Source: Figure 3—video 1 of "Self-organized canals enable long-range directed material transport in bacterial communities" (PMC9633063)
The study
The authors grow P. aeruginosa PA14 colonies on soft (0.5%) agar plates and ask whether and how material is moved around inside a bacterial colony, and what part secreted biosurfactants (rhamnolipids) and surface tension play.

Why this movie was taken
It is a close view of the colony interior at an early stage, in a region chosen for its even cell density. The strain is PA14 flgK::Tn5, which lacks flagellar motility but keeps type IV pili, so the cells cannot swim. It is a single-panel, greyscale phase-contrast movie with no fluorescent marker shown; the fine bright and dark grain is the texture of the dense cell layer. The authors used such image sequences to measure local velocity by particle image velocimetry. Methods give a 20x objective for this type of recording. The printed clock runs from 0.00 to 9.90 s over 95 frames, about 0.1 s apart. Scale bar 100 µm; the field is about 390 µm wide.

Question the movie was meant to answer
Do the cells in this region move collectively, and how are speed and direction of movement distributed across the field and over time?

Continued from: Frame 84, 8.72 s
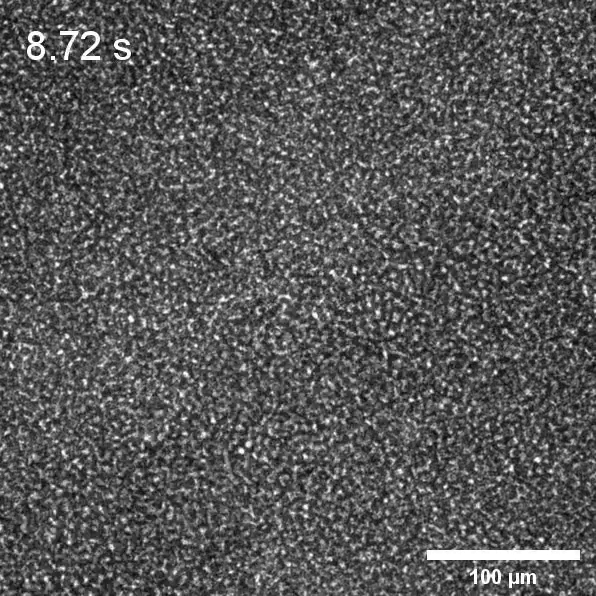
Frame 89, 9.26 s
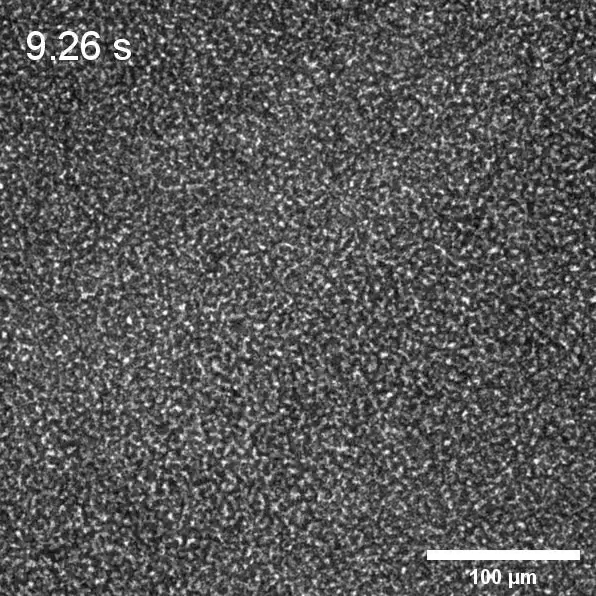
The fast cells are still being carried at about 22-25 µm/s through the middle of the stream. At that pace they shift 2-2.5 µm per 0.1 s, about the spacing between neighbouring cells, and cells at different depths move by different amounts. Individual pairs such as the bright one in the lower centre are therefore soon lost, although the whole group keeps one heading. Both long travel and layers sliding are at work; random jostling is not needed.

The left-hand flank moves on: a bright point well down that side has crept about 4 µm downstream since 7.66 s, roughly 2.5 µm/s. Pilus crawling usually reaches about a micrometre per second or less, and would not be expected to keep every cell on the stream's heading, so passive drag is the better explanation here too.

Density stays even, and the driving force remains unresolved.

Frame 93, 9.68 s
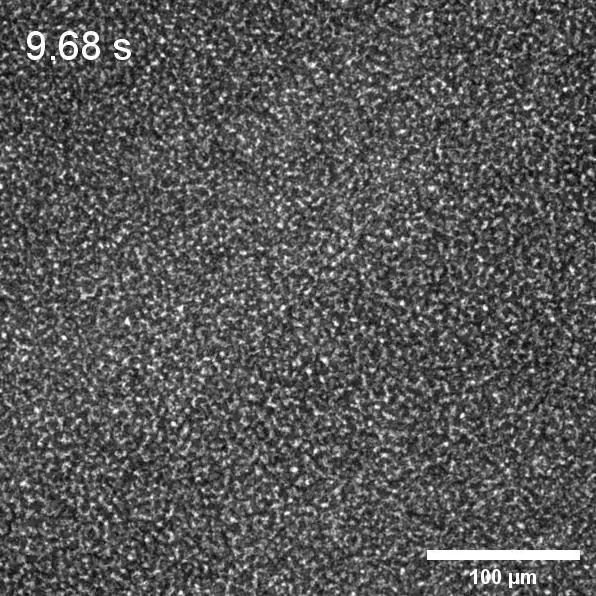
The cells are still being carried, and the flank cells visibly move as a group. Two bright, cell-sized points on the left side, about 35 µm apart, shift together by about 1.2 µm over 0.42 s. The shift is parallel to the stream and downstream, at nearly 3 µm/s, and continues their earlier creep. A mark near the top centre moves less, as expected farther from the stream, so stage drift is not the cause. Separate cells pulling with their own pili would rarely match in this way. Slow fluid, or a deforming network of cells and polymer dragged by the stream, could carry both.

In the stream itself cells run at about 20-25 µm/s on the same diagonal. Bright clusters right of centre lose their form within about 0.2 s, as sliding layers would make them do; no slow episode is needed, because the stream's speed does not dip.

Density stays even, and the driving force remains unresolved.

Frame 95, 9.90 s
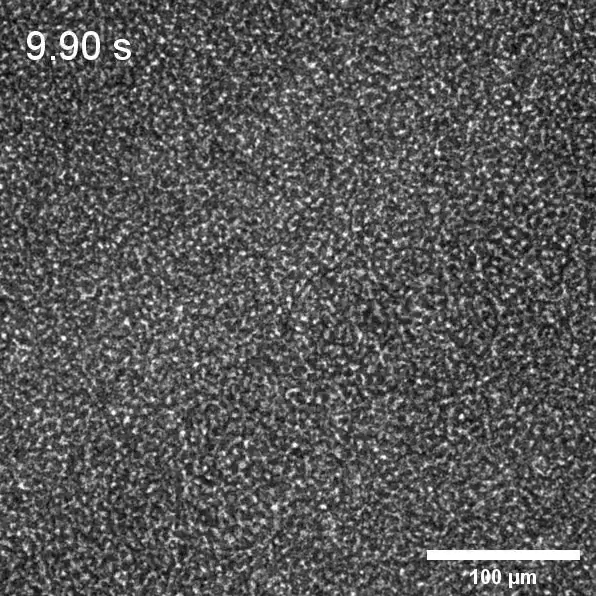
The cells are still streaming at the last time point, and the stream's position, width, heading and speed have hardly changed in almost 10 s. Cells along its middle run at about 21-23 µm/s and have been carried more than 200 µm since the start. Cells beside it on the left continue their joint creep of 2-3 µm/s through 9.90 s. On the opposite flank the pace is similar, and only the far upper-left corner is nearly at rest. A short streak in the upper part of the layer holds its form because it lies outside the fast band.

Passive carriage by fluid remains the likeliest explanation, since no pilus-driven cell would keep this speed and no flagella are turning. A rhamnolipid gradient is a good candidate for the drive, but the movie shows the motion and not its cause. The stream has run all this time through a layer as dense as its banks, without opening a visible channel. The dark spot fades again, fixed in place.

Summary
The colony interior is a dense, wet layer of non-swimming *P. aeruginosa*, and a steady stream of cells runs through it. From 0.00 s to 9.90 s the stream crosses the field diagonally, from the upper-right corner toward the lower-left, with almost no change of path. Cells along its middle travel at about 20-26 µm/s, and a band about 110 µm wide moves faster than 10 µm/s. To either side the speed falls smoothly, to 2-3 µm/s on the flanks and about 0.5-1 µm/s in the far upper-left. The flank cells creep the same way as the stream.

Growth, diffusion and pilus pulling are all too slow for the stream, and swimming is absent, so fluid probably carries the cells. Something must keep driving it. A surface-tension gradient from rhamnolipids and pressure from water drawn into the colony have both been proposed in other work (PMC10327653). Density is even inside and outside the stream and does not change, so the cells leaving are replaced from upstream. Such a stream carries cells or large secreted particles 100 µm in about four seconds, against hours for diffusing cells.

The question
Yes. The cells move collectively. Neighbours share a heading from the first 0.02 s, when stream cells shift about half a micrometre together. Averaged over the movie, local headings across the field differ by only a few degrees, with no swirls or counter-current. Speed is distributed as a bell-shaped profile across the stream. About a third of the field moves faster than 10 µm/s and about half faster than 5 µm/s. Over time the stream is steady: on its shoulders the speed stays within about 10-15% of its mean, and the band's edges move by only a few micrometres. In the middle, short-term speed is less certain because the cell pattern is partly lost within 0.1 s.

The movie does not show what drives the flow. In another movie of the study, channels in a colony branch fade from view after surfactant is placed ahead of it, and its caption reports that the flow ceased. That supports a surface-tension drive in canals like those, but is not a test of this stream.

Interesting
1. The stream runs through a layer as dense as its banks, with no visible wall or channel. Flow may therefore organise before any open canal exists, perhaps because a narrow strip has a stronger drive or less drag. I am sure of the stream and its even density, not of what confines it. Following the same place for hours, with local thickness and rhamnolipid reporter signal, would test this.

2. The flank cells creep together downstream rather than holding still (for example 7.66-9.90 s, 2-3 µm/s at the left). They are probably dragged by the stream, and any attachment to the agar must slip or lie deeper. I am confident of the creep. Comparing *pilA* and *pel* mutants would show whether pili or matrix set the flank drag. Another of the study's movies, of a colony lacking pilus extension, shows a similar narrow stream several times faster, so working pili are not required for streaming.

3. In the middle of the stream the cell pattern smears along the flow but not across it, so cells at one place probably span about 10 to 40 µm/s. Layers at different depths are the likeliest cause, with cells nearest the agar slowest. Confidence is moderate. Tracking sparse fluorescent cells at several focal depths would settle it.

4. A dark spot on the upper-left flank stays fixed while cells creep past it, and its contrast rises and falls over a second or more. It may be attached material covered by slow cells, or an object outside the layer. I am confident it does not move, unsure what it is. Focus stacks would help.

